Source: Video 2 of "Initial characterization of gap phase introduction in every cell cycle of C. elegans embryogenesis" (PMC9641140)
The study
The authors built fluorescent cell-cycle reporters (Worm-FUCCI) and used time-lapse 3D confocal imaging to follow cell-cycle phases in living C. elegans embryos.

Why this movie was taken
Older embryos twitch, which hinders cell tracking. Here pat-3 (a beta-integrin subunit needed for muscle) was depleted by RNAi to inhibit twitching, so imaging could continue later. One embryo carries both nuclear reporters. Red: mCherry fused to a CDT-1 fragment, designed to be destroyed in S phase and to mark G1/G0 and G2. Green: GFP fused to a CYB-1 fragment, designed to be destroyed around M/G1 and to mark S and G2. Red alone is read as G1/G0, green alone as S, both as G2. Single panel, apparently a 3D projection. Stacks were generally taken about every 1.5 min; the interval between movie frames is not confirmed. No clock or scale bar is visible in the frames supplied.

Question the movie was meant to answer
How do the two reporters change over time, and in which cells, in late embryogenesis?

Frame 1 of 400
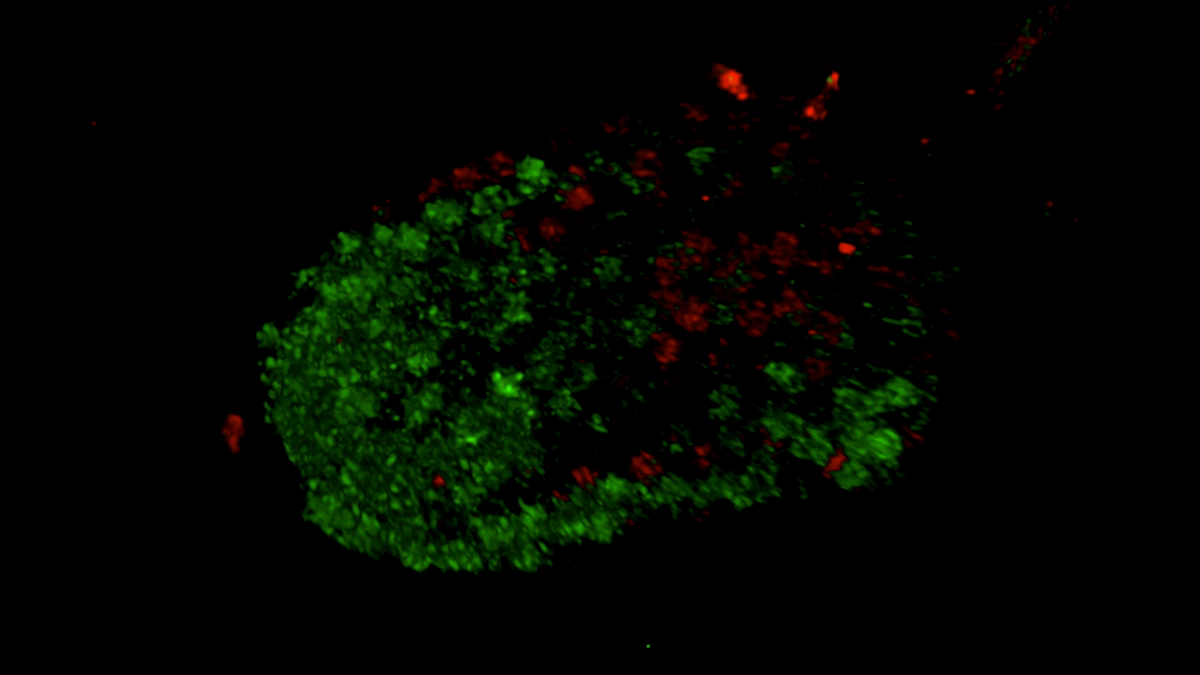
A C. elegans embryo builds itself through an almost invariant lineage. Early blastomeres alternate S phase and mitosis with little or no gap, and later cells add gaps and eventually stop dividing. The two reporters read out the proteolysis behind this cycle. The CDT-1 fragment carries the fate of a replication-licensing factor, destroyed during S phase so that DNA is copied only once. The CYB-1 fragment follows cyclin B, destroyed around mitotic exit and in G1. Loss of PAT-3 integrin should disable the body-wall muscle that would otherwise make the embryo twitch, so cells can be followed as they leave the cycle.

For now much of the embryo retains the CYB-1 reporter. Small, crowded cells fill one end, probably the future head with its many neuronal precursors, and continue as a band along one flank. With little CDT-1 signal, they read as S phase, although slow mCherry maturation could make some G2 cells look the same. A separate cluster toward the opposite end, at a depth the projection cannot give, plus scattered cells near both flanks, carry CDT-1 alone and read as G1/G0; one frame cannot tell a pause from permanent exit. The lineages are therefore already out of step. Isolated bright CDT-1-channel spots at the margin could be polar bodies or dying cells.

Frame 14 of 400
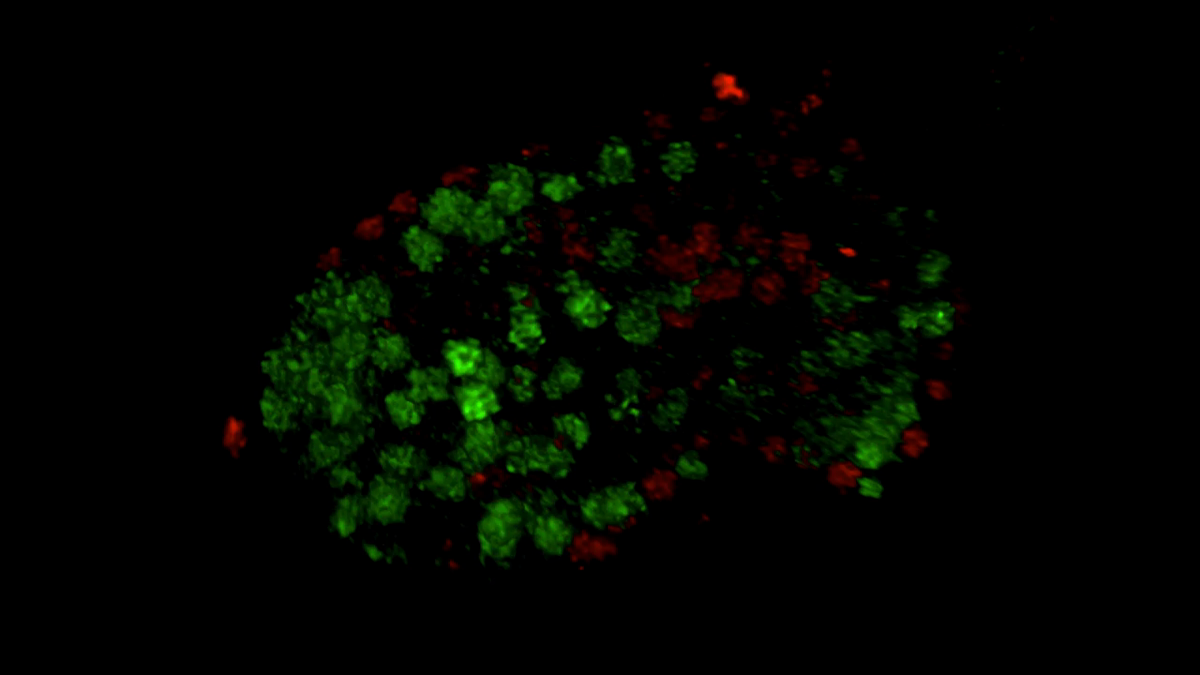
Many anterior cells are clearing the CYB-1 reporter, one after another rather than all at once. The head-side sheet and the flank band have thinned to separate positive nuclei, and only the extreme tip is still tightly packed. The likely cause is APC/C-driven destruction as cells finish a division and enter G1. Neighbouring nuclei keep or gain signal, so bleaching alone is a poor explanation, though I cannot follow individual mitoses here. Many of the earlier "S-phase" cells were therefore probably close to division.

Most of the vacated space shows neither reporter. CDT-1 fragment may need time to accumulate and mCherry to mature, so new G1 cells could pass through a dark period. A few CDT-1-positive nuclei have become clearer along both flanks and at the opposite end, while the CDT-1 cluster toward the tail persists, favouring a long G1 or exit.

Two inner cells brighten for CYB-1 and move together. They were already separate, so they are not a fresh division, and are probably still cycling.

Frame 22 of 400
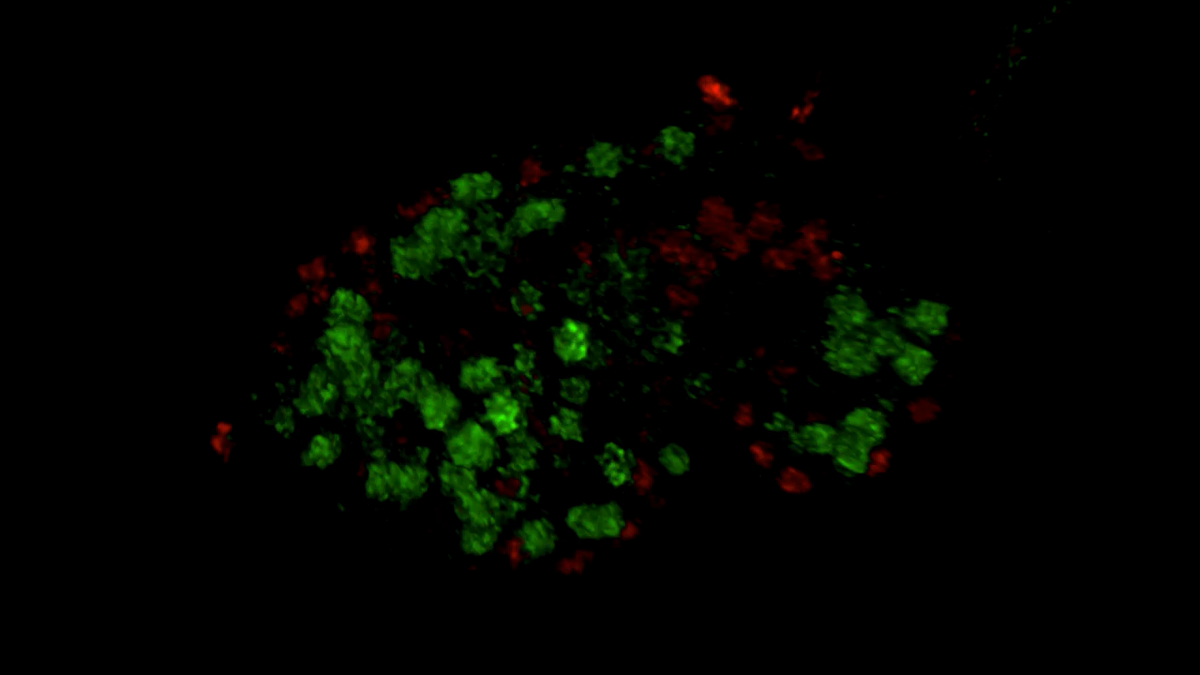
Cell-cycle exit continues patchily while the tissue keeps rearranging. At the head tip the packed CYB-1-positive sheet breaks up further, leaving scattered nuclei and a dark rim, consistent with more cells destroying the reporter at mitotic exit. Few of these cells gain CDT-1 signal, so they could still be in the dark early-G1 period. Some of the faintest signals fade in both channels together, so part of this loss may be reduced detection.

The CDT-1 nuclei along the anterior flank mostly slide toward the head tip as a row, suggesting movement of existing G1/G0 cells, perhaps epidermal, rather than many new entries. The CDT-1 cluster toward the tail stays negative for CYB-1, strengthening the case for a long G1 or exit. Its nuclei begin to sort into two short rows, which would suit dorsal epidermis; gut is another guess.

The bright inner pair shifts together and dims without a visible division, while a neighbour moves in beside it. Toward the tail, the diffuse CYB-1 signal resolves into two groups of nuclei, so these cells probably remain in cycle.

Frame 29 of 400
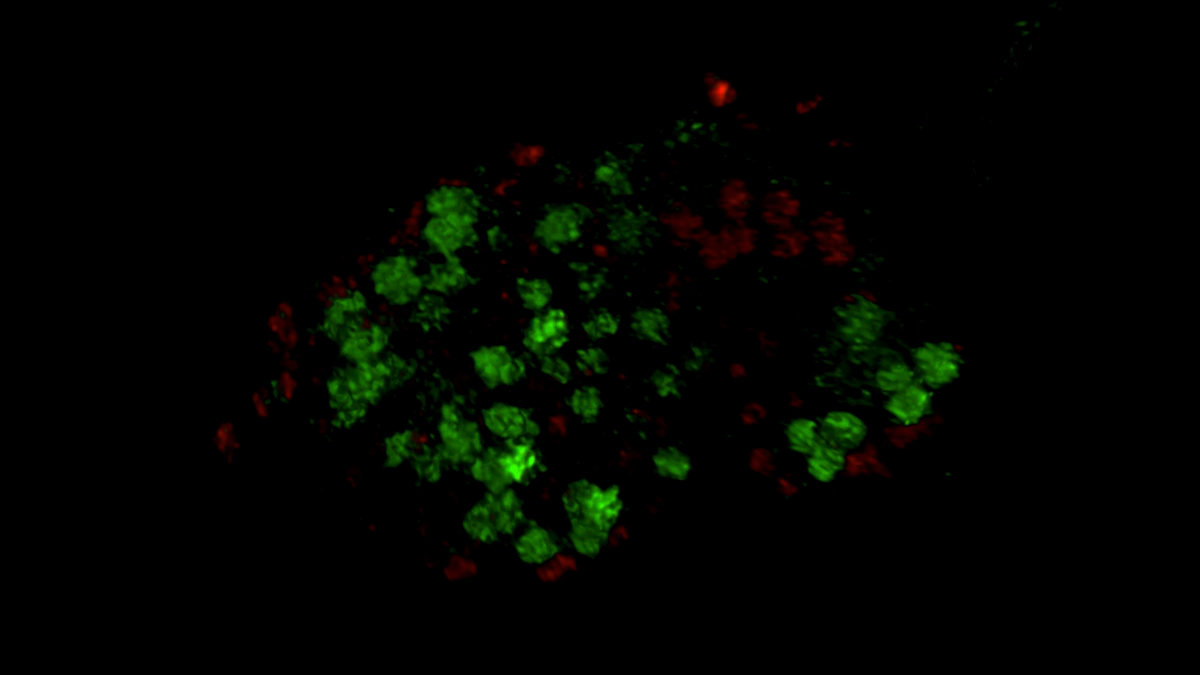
Cells are still losing the CYB-1 reporter one by one, now along the trunk flank and toward the tail. Of the two isolated nuclei on the flank nearest the CDT-1 cluster, one fades into scattered specks and the other dims and breaks up. Mitosis would produce this, with the nuclear envelope opening and APC/C then destroying the reporter, but I see no clear daughters. Toward the tail, part of one group becomes faint and diffuse while adjacent nuclei stay bright, so their cycles are not synchronous.

In the head, an elongated patch of signal resolves into two smaller, fainter nuclei: either a division or two overlapping cells separating. The bright inner cells move apart, one toward the opposite flank, where a third bright cell settles against a neighbour. They keep their reporter, so they have probably not divided yet.

The CDT-1 cluster stays CYB-1-negative and lies in roughly two rows. This favours dorsal epidermis: in other work its two dorsal-most rows of cells interdigitate into one as morphogenesis begins [PMC2274882]. The paused intestine remains possible.

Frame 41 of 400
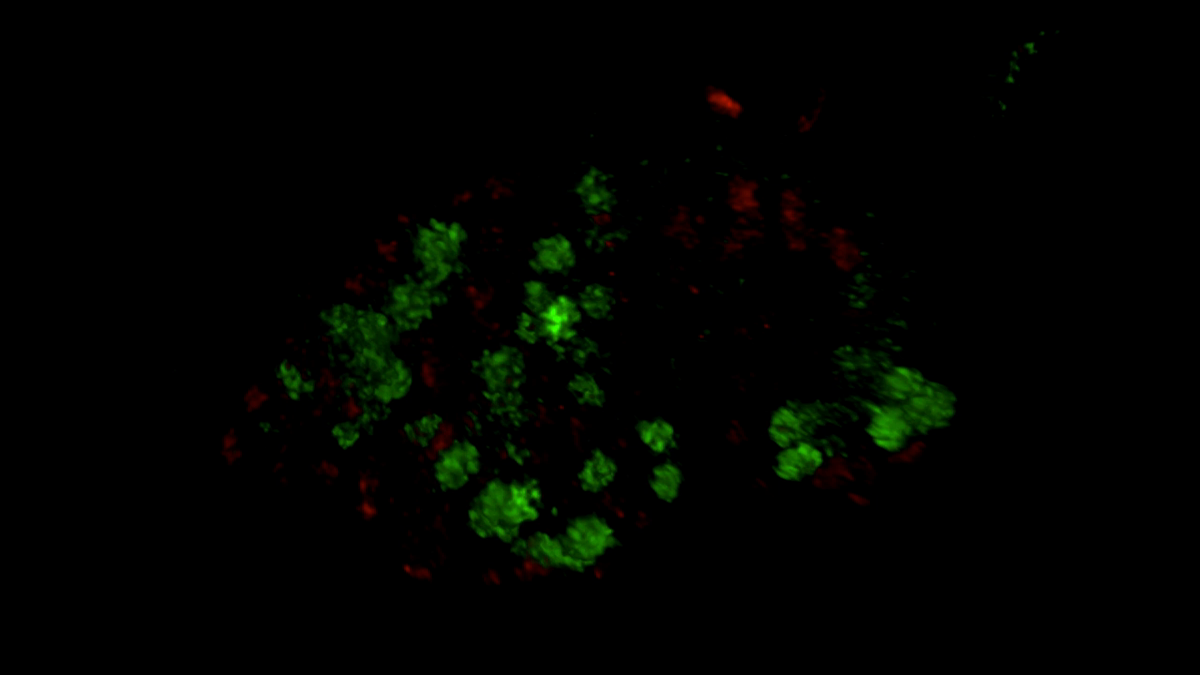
Cells in the head are now filling in the other half of the G1/G0 signature. Small, faint CDT-1-positive nuclei appear and persist between the remaining CYB-1 cells, where there was earlier little signal in either channel. This supports a dark early-G1 period followed by CDT-1 accumulation, although some may be existing flank cells moving inward.

CYB-1 cells continue to thin out asynchronously. A central head nucleus stays compact for most of the interval, then abruptly becomes broad and grainy, as expected if its envelope opens in mitosis and the reporter spreads through the cytoplasm; no daughters are visible yet. One tail nucleus similarly loses its outline beside two sharp ones. The bright inner cells keep their reporter, so they have probably not completed mitosis.

Two trunk nuclei shift together toward the flank. One was already present but dim, so this is movement, not division. The two rows of CDT-1 nuclei thin toward a single arc while staying CYB-1-negative, as dorsal intercalation would produce, though the CDT-1 signal is dimming and some nuclei may be missed.

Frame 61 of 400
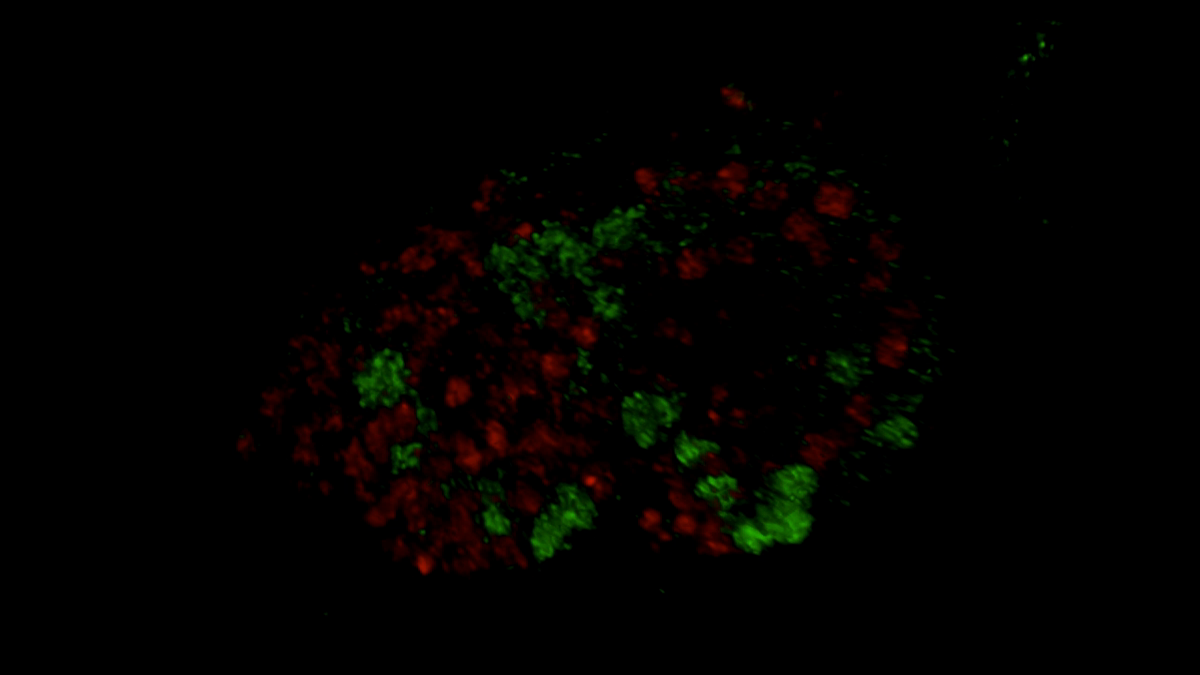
Cells in the head are now entering G1/G0 en masse. Nuclei carrying only the CDT-1 reporter accumulate steadily between the shrinking CYB-1 cells and, by the end, fill most of the head. There are too many for migration from the flank to explain, so this strengthens the dark early-G1 idea: CYB-1 is destroyed first, then CDT-1 fragment builds up unopposed.

One division can be followed. The central head nucleus that had become broad and grainy elongates and resolves into two by about frame 47, and both products have nearly lost CYB-1 by frame 53. That is the order expected of envelope breakdown, mitosis and then APC/C-driven destruction. Near the bend, two CYB-1 nuclei dissolve into specks around frame 55 and compact nuclei are back by frame 60, perhaps another mitosis.

Morphogenesis runs alongside. The bright CYB-1 tail group swings from the end of the embryo toward the head along one flank, leaving a cleft between head and tail. This resembles ventral folding at the bean-to-comma transition. These tail cells keep CYB-1, so folding does not wait for every cell to exit the cycle. The CDT-1 nuclei that lay in two rows now form one arc along the outer, probably dorsal curve, as dorsal epidermis would after intercalating.

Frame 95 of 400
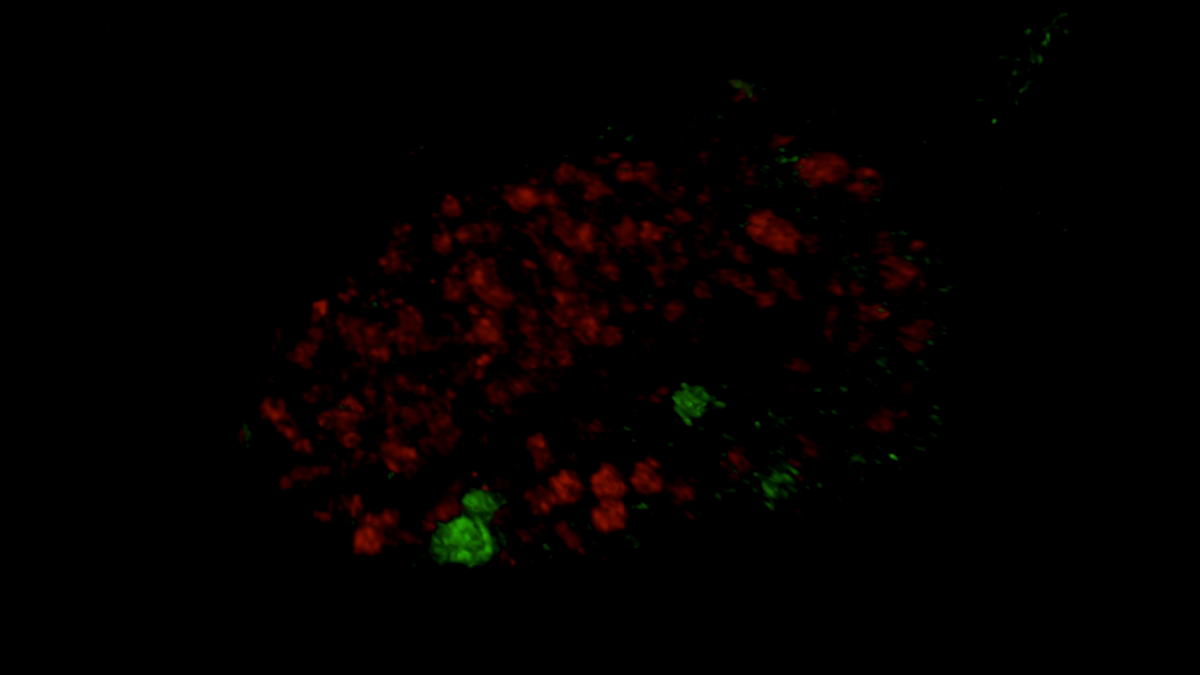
The embryo is now almost entirely in G1/G0. The remaining head cells and flank band clear CYB-1 quickly, breaking into specks and then vanishing, and the CDT-1-only state persists through the rest of the interval. One large head nucleus shows the route: it is broad and grainy at the start, splits at frame 62 into two joined halves, separates into two smaller nuclei by frame 66, and both lose CYB-1 by about frame 74. This is a late division followed by reporter destruction in both daughters. A broad trunk signal also resolves into two and fades, but those cells had overlapped before. Clearing in head and flank while a tail nucleus stays bright argues for local proteolysis over bleaching.

Elongation follows: the tail slides forward under the head by about a third of the embryo's length and the cleft closes, roughly comma toward twofold, slowing at the end. Epidermal actomyosin drives this early elongation in other work, before muscle is required, so it can proceed despite PAT-3 depletion.

The tail carries one large CYB-1 nucleus with a smaller companion, and an inner trunk nucleus sharpens after being faint. Their lack of CDT-1 formally reads as S phase, but long retention could reflect a late delay; a germline precursor is only a guess for the trunk cell.

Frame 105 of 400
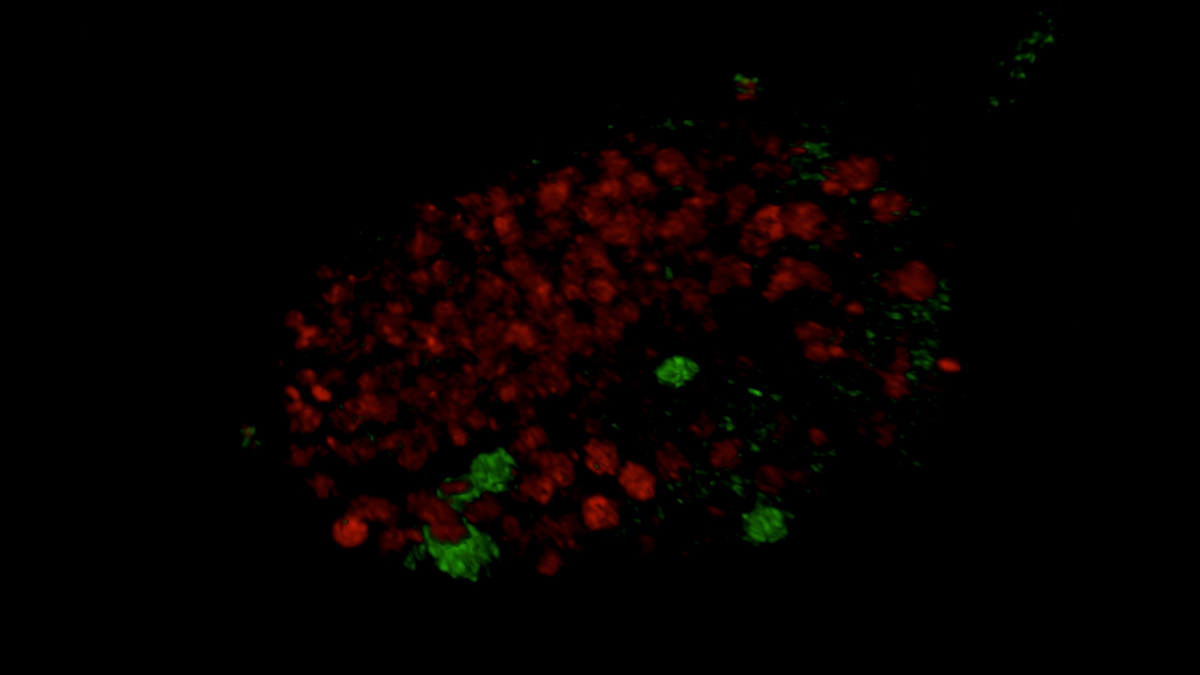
The embryo holds its G1/G0 state: across the head and outer flank, CDT-1-positive nuclei persist and none visibly regains the CYB-1 reporter. Continued CDT-1 fragment build-up and mCherry maturation may make these nuclei clearer, but much of the final brightening is embryo-wide and could be better detection. The longer the head stays this way, the more likely most of its cells have left the cycle.

At the tail, the two CYB-1 nuclei move apart, with CDT-1-positive nuclei now between or over them. The smaller one comes to look nearly full-sized early on, so it was probably partly hidden by its neighbour. Both were already present, so this is tissue movement, not division. The tail tip has almost stopped advancing.

The inner trunk nucleus keeps its reporter, and a faint, speckled nucleus near the flank becomes compact between one frame and the next, at frame 97. The two trunk nuclei spread apart by about half at the same moment, so the trunk has probably rolled and brought both into better view, rather than the flank cell gaining reporter. These four cells have evidently not undergone cyclin-B-type destruction, consistent with delayed S or G2; the missing CDT-1 signal makes G2 uncertain.

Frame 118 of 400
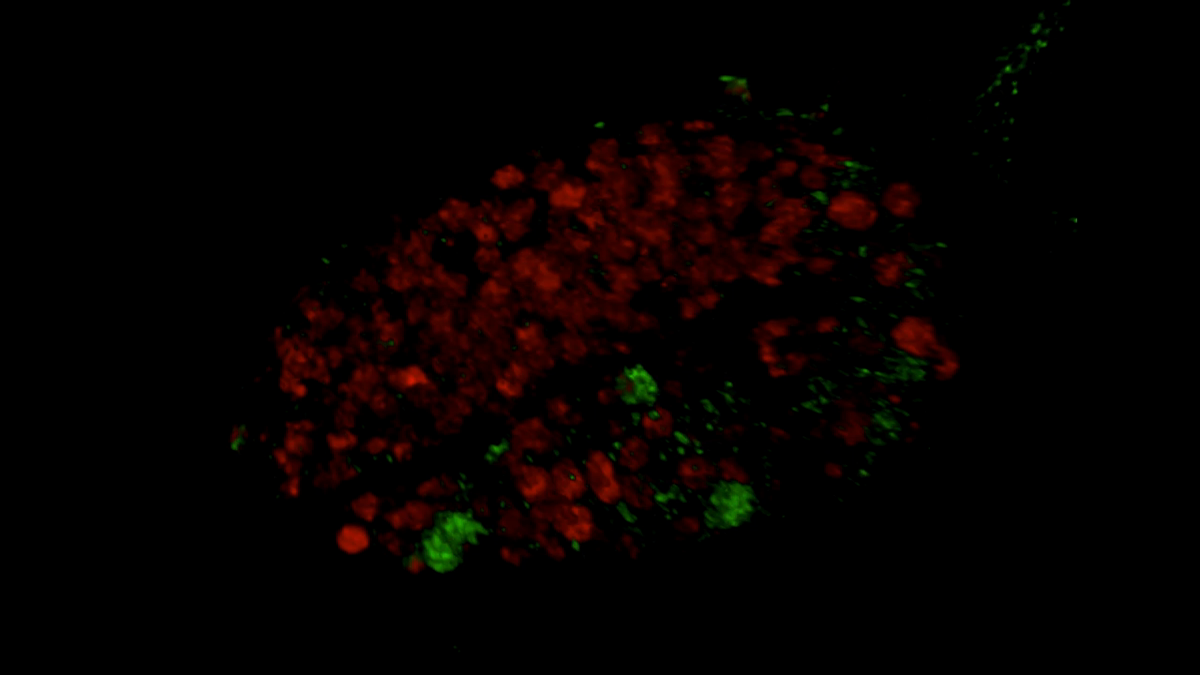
One of the last CYB-1-positive cells is now losing its reporter. The smaller tail nucleus shrinks to a speck, losing most of its signal in only a few frames after about frame 113, and the strand of signal linking it to its larger neighbour breaks up. No daughters appear, so this could be proteolysis without division. Cell death or movement behind CDT-1-positive cells could look the same. The larger tail nucleus turns briefly two-lobed, then smaller and irregular, but does not resolve into two lasting nuclei.

The flank nucleus keeps its reporter. The inner trunk nucleus also stays CYB-1-positive but gains a small CDT-1 patch late on; this is probably a neighbour overlapping in projection, since G2 should fill the nucleus with both markers.

Head cells remain in G1/G0. Both trunk CYB-1 nuclei shift headward and several CDT-1 nuclei in the tail line up in a short row, but the tail tip stays where it was. The trunk is therefore still rearranging or rolling, without clear further elongation. Fine specks in the trunk and bend may be autofluorescent gut granules, so they should not be read as cycling cells.

